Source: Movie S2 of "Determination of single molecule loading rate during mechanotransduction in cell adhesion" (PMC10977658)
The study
The authors build DNA tension sensors that become fluorescent when a cell's pull strips off a quencher strand, calibrate them with optical tweezers, and use them to study the forces that living cells put on single integrins.

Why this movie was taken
It shows the two-level sensor in untreated human U2-OS cells expressing paxillin-GFP, seeded for one hour on glass. Two sensors are joined in series under one integrin ligand (cRGDfK), at low density, with extra sensor-free ligand to support spreading. Red (Atto647N) is designed to turn on above about 16 pN, green (Cy3) above about 30 pN. Earlier signals were erased with fresh quencher strands before recording. Left: red and green over the reflection interference contrast (RICM) image of the ventral cell surface, in grey. Right: the same signals over paxillin-GFP, a focal adhesion marker, shown in blue. Yellow circles are added by the authors to mark spots picked for analysis. One frame every 5 s, 0 to 500 s. Scale bar 10 µm.

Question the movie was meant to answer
Where and when do red and green spots appear relative to the cell and its adhesions, and how do the two colours relate at individual spots?

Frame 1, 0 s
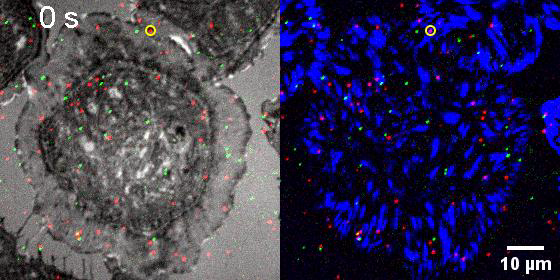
This osteosarcoma cell grips the glass through integrins, which bind cRGDfK outside and connect through talin and other adaptors to actin inside. Actin flow and myosin II normally load these links, and paxillin gathers where integrins cluster. Here some ligands sit on two DNA force gauges in series, each a duplex whose quencher strand is stripped off above a set force (PMC11950791). One integrin's rising pull should therefore light Atto647N above about 16 pN and then Cy3 above about 30 pN, and the delay between the two would show how fast that integrin is loaded.

The cell is already well spread after its hour on glass. A broad, thin lamella surrounds the cell body, and neighbours touch its edges. Paxillin marks many mature-looking, elongated adhesions, roughly radial near the margin and shorter and less ordered under the body, as expected if actin pulls inward.

Sparse Atto647N and Cy3 spots lie in the lamella and under the body, some on paxillin and others beside it. The circled Atto647N spot lies in the lamella over paxillin signal, with no clear Cy3, consistent with a pull between the thresholds. However, spots also dot cell-free glass, so some are probably defective or incompletely erased sensors. Lone Cy3 spots likewise suggest missing or bleached Atto647N. One frame cannot date any opening.

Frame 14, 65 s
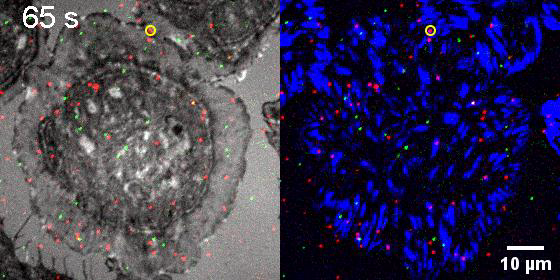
A single integrin in the lamella probably had its load raised past the second threshold. The circled spot, which showed only Atto647N at the start, gained Cy3 by 10 s, still over paxillin. Atto647N was already on, so the full 16-to-30 pN delay is unknown. Cy3 then disappeared between 30 and 45 s while Atto647N stayed. A stripped sensor should keep shining after force drops, so this loss more likely means Cy3 bleaching or quencher rebinding than relaxation.

A second Atto647N spot, on an adhesion near the edge of the cell body, also gained Cy3 by 45 s and kept it to 65 s, the order expected for two gauges in series. Elsewhere new Atto647N spots appeared without Cy3, including a persistent bright one close to others under the body by 30 s. Those integrins may have let go or stalled below 30 pN.

The paxillin pattern barely rearranged, so these load steps occurred within established adhesions, probably driven by actin flow and myosin. Many lone Cy3 spots came and went, remaining unreliable as force reports.

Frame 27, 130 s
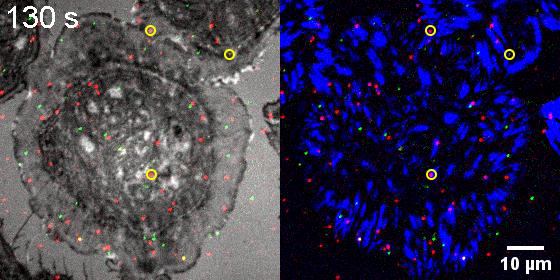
Individual integrins are still being loaded one at a time within stable adhesions. One sensor on an outer lamellar adhesion, which had shown only Atto647N since recording began, lit Cy3 at 80 s and kept both signals to 130 s. If this is one integrin pulling once, its load spent at least about 75 s between 16 and 30 pN, below roughly 0.2 pN/s. It could instead have paused, or a first integrin could have opened the weaker gauge and let go, leaving a later pull to open the stronger one.

Under the cell body, a newly circled sensor on a small paxillin patch lit Atto647N at 115 s. It shows no clear Cy3 by 130 s, so that integrin has probably passed 16 pN but not 30 pN. Adhesions beneath the body therefore seem to bear load too. A third mark, under the neighbouring cell, holds only a faint, diffuse signal that cannot be read as a force step.

The first circled integrin's sensor kept Atto647N without a lasting return of Cy3, so its force can no longer be read. Paxillin barely rearranged, suggesting that single links load while the larger adhesion persists.

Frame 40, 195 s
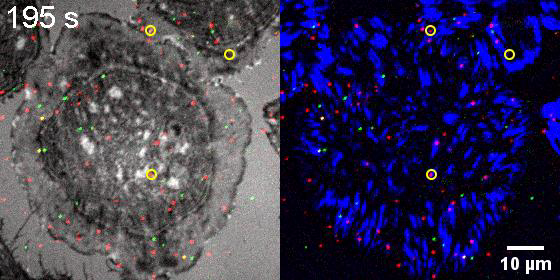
The integrin under the cell body now gives the first loading history with both steps seen. Its sensor, on a small paxillin patch, lit Atto647N at 115 s and Cy3 at 140 s, so its load probably took 20 to 30 s to climb from 16 to 30 pN. That implies roughly 0.5 to 0.7 pN/s, at the slow end of the 0.5 to 4 pN/s reported with such paired sensors (PMC11950791) and compatible with pulling by actin flow and myosin. Cy3 was gone from 165 s while Atto647N stayed, which again suggests bleaching or requenching rather than unloading.

Two sensors on one flank, at the edge of the cell body and in the nearby lamella, had long shown Atto647N alone and gained Cy3 at 175 and 190 s, keeping it to 195 s. Their integrins were either loaded very slowly or pulled again later. New Atto647N spots on or beside lamellar adhesions, including one lit at 185 s near a large adhesion, still lack Cy3, so those integrins may still be loading or may have let go. Paxillin barely rearranged, so load continues to rise link by link within lasting adhesions.

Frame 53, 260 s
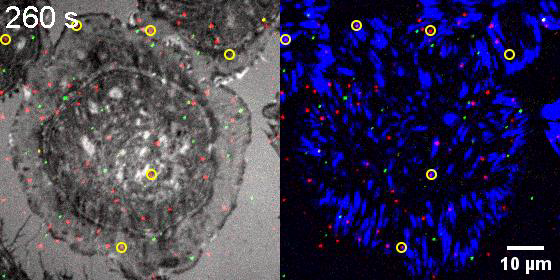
Integrins in the same cell now follow different loading courses, some fast. At the outer lamellar margin, one integrin's sensor lit Atto647N at 230 s and clear Cy3 at 240 s, so its load climbed from 16 to 30 pN in 5 to 15 s, roughly 0.9 to 2.8 pN/s. Near a large lamellar adhesion, the sensor that lit Atto647N at 185 s gained Cy3 at 200 s, about 0.7 to 1.4 pN/s; its Cy3 was lost at 225 s while Atto647N remained, favouring bleaching or requenching over unloading. An uncircled sensor under the upper neighbour did the same between 220 and 235 s, so this pace is not peculiar to one cell.

On the opposite lamella, a sensor beside a paxillin patch opened to Atto647N at 215 s but shows no clear Cy3 by 260 s. That integrin is either loading below about 0.3 pN/s or, just as likely, has released its ligand; a dark Cy3 is also possible. Another neighbour's newly marked sensor holds only Atto647N from 240 s.

Paxillin stays largely in place while RICM patches under the body rearrange, so the ventral membrane shifts height without visibly dismantling adhesions.

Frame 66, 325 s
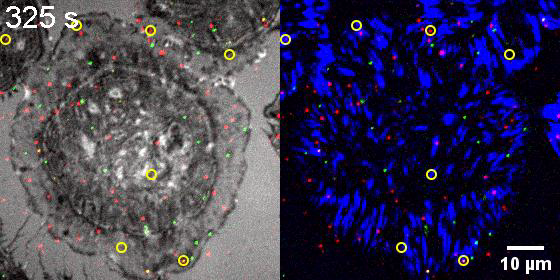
Several integrins were loaded past both thresholds, all at a slow pace. A newly circled sensor on an outer lamellar adhesion lit Atto647N at 265 s and Cy3 at 295 s, a 25 to 35 s climb or roughly 0.4 to 0.6 pN/s, and kept both to 325 s apart from a brief Cy3 dropout. Under the neighbour, the circled sensor that lit Atto647N at 240 s gained Cy3 at 275 s, about 0.35 to 0.5 pN/s, then lost Cy3 at 305 s. An uncircled sensor at the tip of the lamella also took about 30 s, from 290 to 320 s. These overlap or lie just below the rate under the cell body, so lamella and body can both apply slow loading, probably through actin flow and myosin.

Another lamellar adhesion gained a bright Atto647N spot at 295 s, still without clear Cy3. That integrin may be loading or may have let go.

The earlier sensors on the opposite lamella and under the body lost Atto647N at 265 and 300 s, while the body sensor's paxillin patch remained, so bleaching or requenching is likelier than adhesion loss. Paxillin barely rearranged, but the lamella facing open glass began to darken in RICM, probably settling closer to the glass.

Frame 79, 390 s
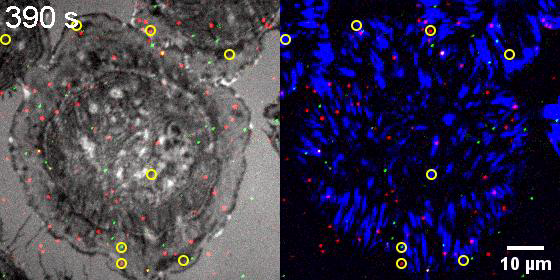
Integrins are still being loaded independently, at rates that differ several-fold. The bright sensor on a lamellar adhesion, which lit Atto647N at 295 s, gained Cy3 at 345 s and kept both to 390 s, so its load took about 50 s to climb from 16 to 30 pN, roughly 0.25 to 0.3 pN/s. Atto647N alone was therefore not proof of release; this integrin was probably still loading.

At the outer lamellar margin, away from bright paxillin, a newly circled sensor lit Atto647N at 340 s and Cy3 at 360 s, about 0.6 to 0.9 pN/s. Its Cy3 faded by 380 s while Atto647N stayed. Clear paxillin signal is thus not required for an integrin to be loaded past 30 pN here.

The circled sensor opened earlier on an outer adhesion lost both signals by 350 s while its paxillin stayed, again favouring bleaching or requenching. At 385 to 390 s, Cy3 appeared exactly where an older circled sensor had lost Atto647N at 265 s. That could be the same sensor's second gauge opening very late, but lone Cy3 spots also appear on cell-free glass, so it remains ambiguous. The lamella facing open glass keeps darkening in RICM.

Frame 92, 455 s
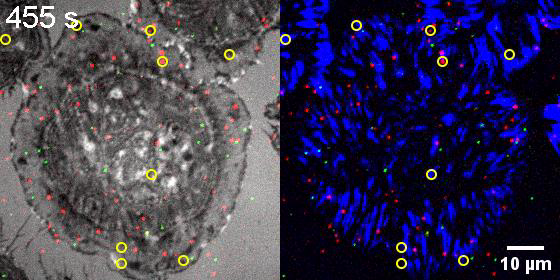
Integrins near this cell's border with its upper neighbour are still taking up load one at a time. A newly circled sensor in the lamella lit Atto647N at 440 s, about 2 µm from the sensor that carried both signals. Cy3 flashed there in a single frame at 450 s and was dark again at 455 s. If that flash was the second gauge opening, the load climbed from 16 to 30 pN in 5 to 15 s, roughly 0.9 to 2.8 pN/s, and the dye then blinked off; one frame cannot settle it. Another integrin in the same lamella opened its sensor to Atto647N by 410 s and has held it without Cy3, implying loading below about 0.3 pN/s, release, or a dark Cy3.

The two-signal sensor lost Cy3 at 445 s. A sensor on the opposite lamella instead lost Atto647N at 405 s and kept Cy3. Either dye can therefore disappear first, probably by bleaching or requenching, so some lone Cy3 spots are old, fully opened sensors.

Paxillin stays largely in place over this minute, while RICM brightening along the neighbour's margin suggests its membrane is lifting there.

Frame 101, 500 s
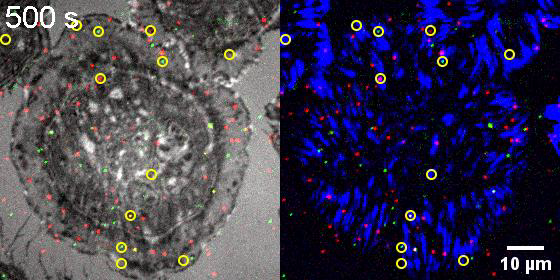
Integrins across this cell are now loading at visibly different rates. At the end of an adhesion near the upper margin, a newly circled sensor lit Atto647N at 460 s and Cy3 already at 465 s, so its load climbed from 16 to 30 pN in under 10 s, above about 1.4 pN/s. Under the lower cell body, another lit Atto647N at 485 s and Cy3 at 495 s, roughly 0.9 to 2.8 pN/s. A bright sensor on paxillin nearer the upper cell body has held only Atto647N since 460 s, so that integrin is loading below about 0.35 pN/s, has let go, or carries a dark Cy3.

By the upper neighbour, the sensor that flashed Cy3 at 450 s lost Atto647N at 465 s, then showed steady Cy3 from 485 s. Its integrin has therefore probably passed 30 pN, though whether at 450 or 485 s is unclear. The adjacent sensor regained Cy3 from 465 s, with later dropouts, so its earlier loss was probably blinking or transient requenching, not permanent bleaching.

Paxillin changes little within this interval, but only about half of the brightest adhesion area still overlaps that at 0 s. Adhesions have thus slowly shifted or turned over, more slowly than single links load.

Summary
U2-OS integrins bind cRGDfK outside and connect to actin inside, so actin flow and myosin II, neither imaged here, probably supply the pull. As one integrin's load rises, its sensor should light Atto647N above about 16 pN and then Cy3 above about 30 pN.

The cell was already spread at 0 s. Its paxillin-marked adhesions barely changed from minute to minute, but by the end only about half of the brightest paxillin area overlapped that at the start. Single integrins loaded one at a time, within or beside these adhesions. In seven circled sensors with both steps clearly seen, Cy3 followed Atto647N by 5 to 35 s, roughly 0.4 to 2.8 pN/s: under the body 115/140 s and 485/495 s; in the lamella 230/240, 265/295, 340/360 and 460/465 s; under a neighbour 240/275 s. One uncircled lamellar sensor took 50 s (295/345 s). This roughly matches 0.5 to 4 pN/s reported with such paired sensors (PMC11950791). Fast and slow climbs occurred at different times and places, with no clear trend. Other sensors held only Atto647N, through slower loading, ligand release or a dark Cy3. Later losses of either dye probably reflect bleaching, blinking or requenching, so they do not time unloading.

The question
The movie answers this partly. Spots appear throughout, in the lamella and under the cell body, some on paxillin and others beside it; nine of 23 new Atto647N spots fell on the brightest quarter of paxillin, too few to show enrichment. Spots on cell-free glass, in places as dense as under the cell, show a background of false signals, so location alone does not prove force. Where both openings were seen in separate frames, Atto647N came before Cy3, as expected for two gauges in series. Away from the circles, however, 34 of 38 new Cy3 spots under the cell arose without Atto647N, and the four that had it are near the number expected by chance, so most lone Cy3 spots are ambiguous. The authors circled sites that show both signals, so neither the fraction reaching 30 pN nor the typical rate can be judged here.

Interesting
First, adhesions under the cell body seem to load integrins past 30 pN, as marginal ones do (115-140 and 485-495 s). Central patches may therefore be under active tension. I am moderately sure, with few events. Mapping all two-step openings by position, with labelled actin and with myosin inhibited, would test this.

Second, the lamella facing open glass darkens in RICM from about 300 s, and the lower lamella more gradually, while bare glass and the remaining lamella hold steady. A bright arc between cell body and lamella also becomes clearer by 260 s. The ventral membrane may be settling outside the arc and rising along it, perhaps beside a contractile actin arc. The changes are real, but RICM contrast is not a simple height scale and the cause is a guess. Multi-wavelength RICM with live actin would help.

Third, the bright RICM slit between this lamella and its upper neighbour at 0 s has shrunk by 130 s, while the neighbour's margin is bright again at 500 s. Neighbours may exchange substrate contact at their border. I have low confidence; labelling each membrane separately would show which cell moves.

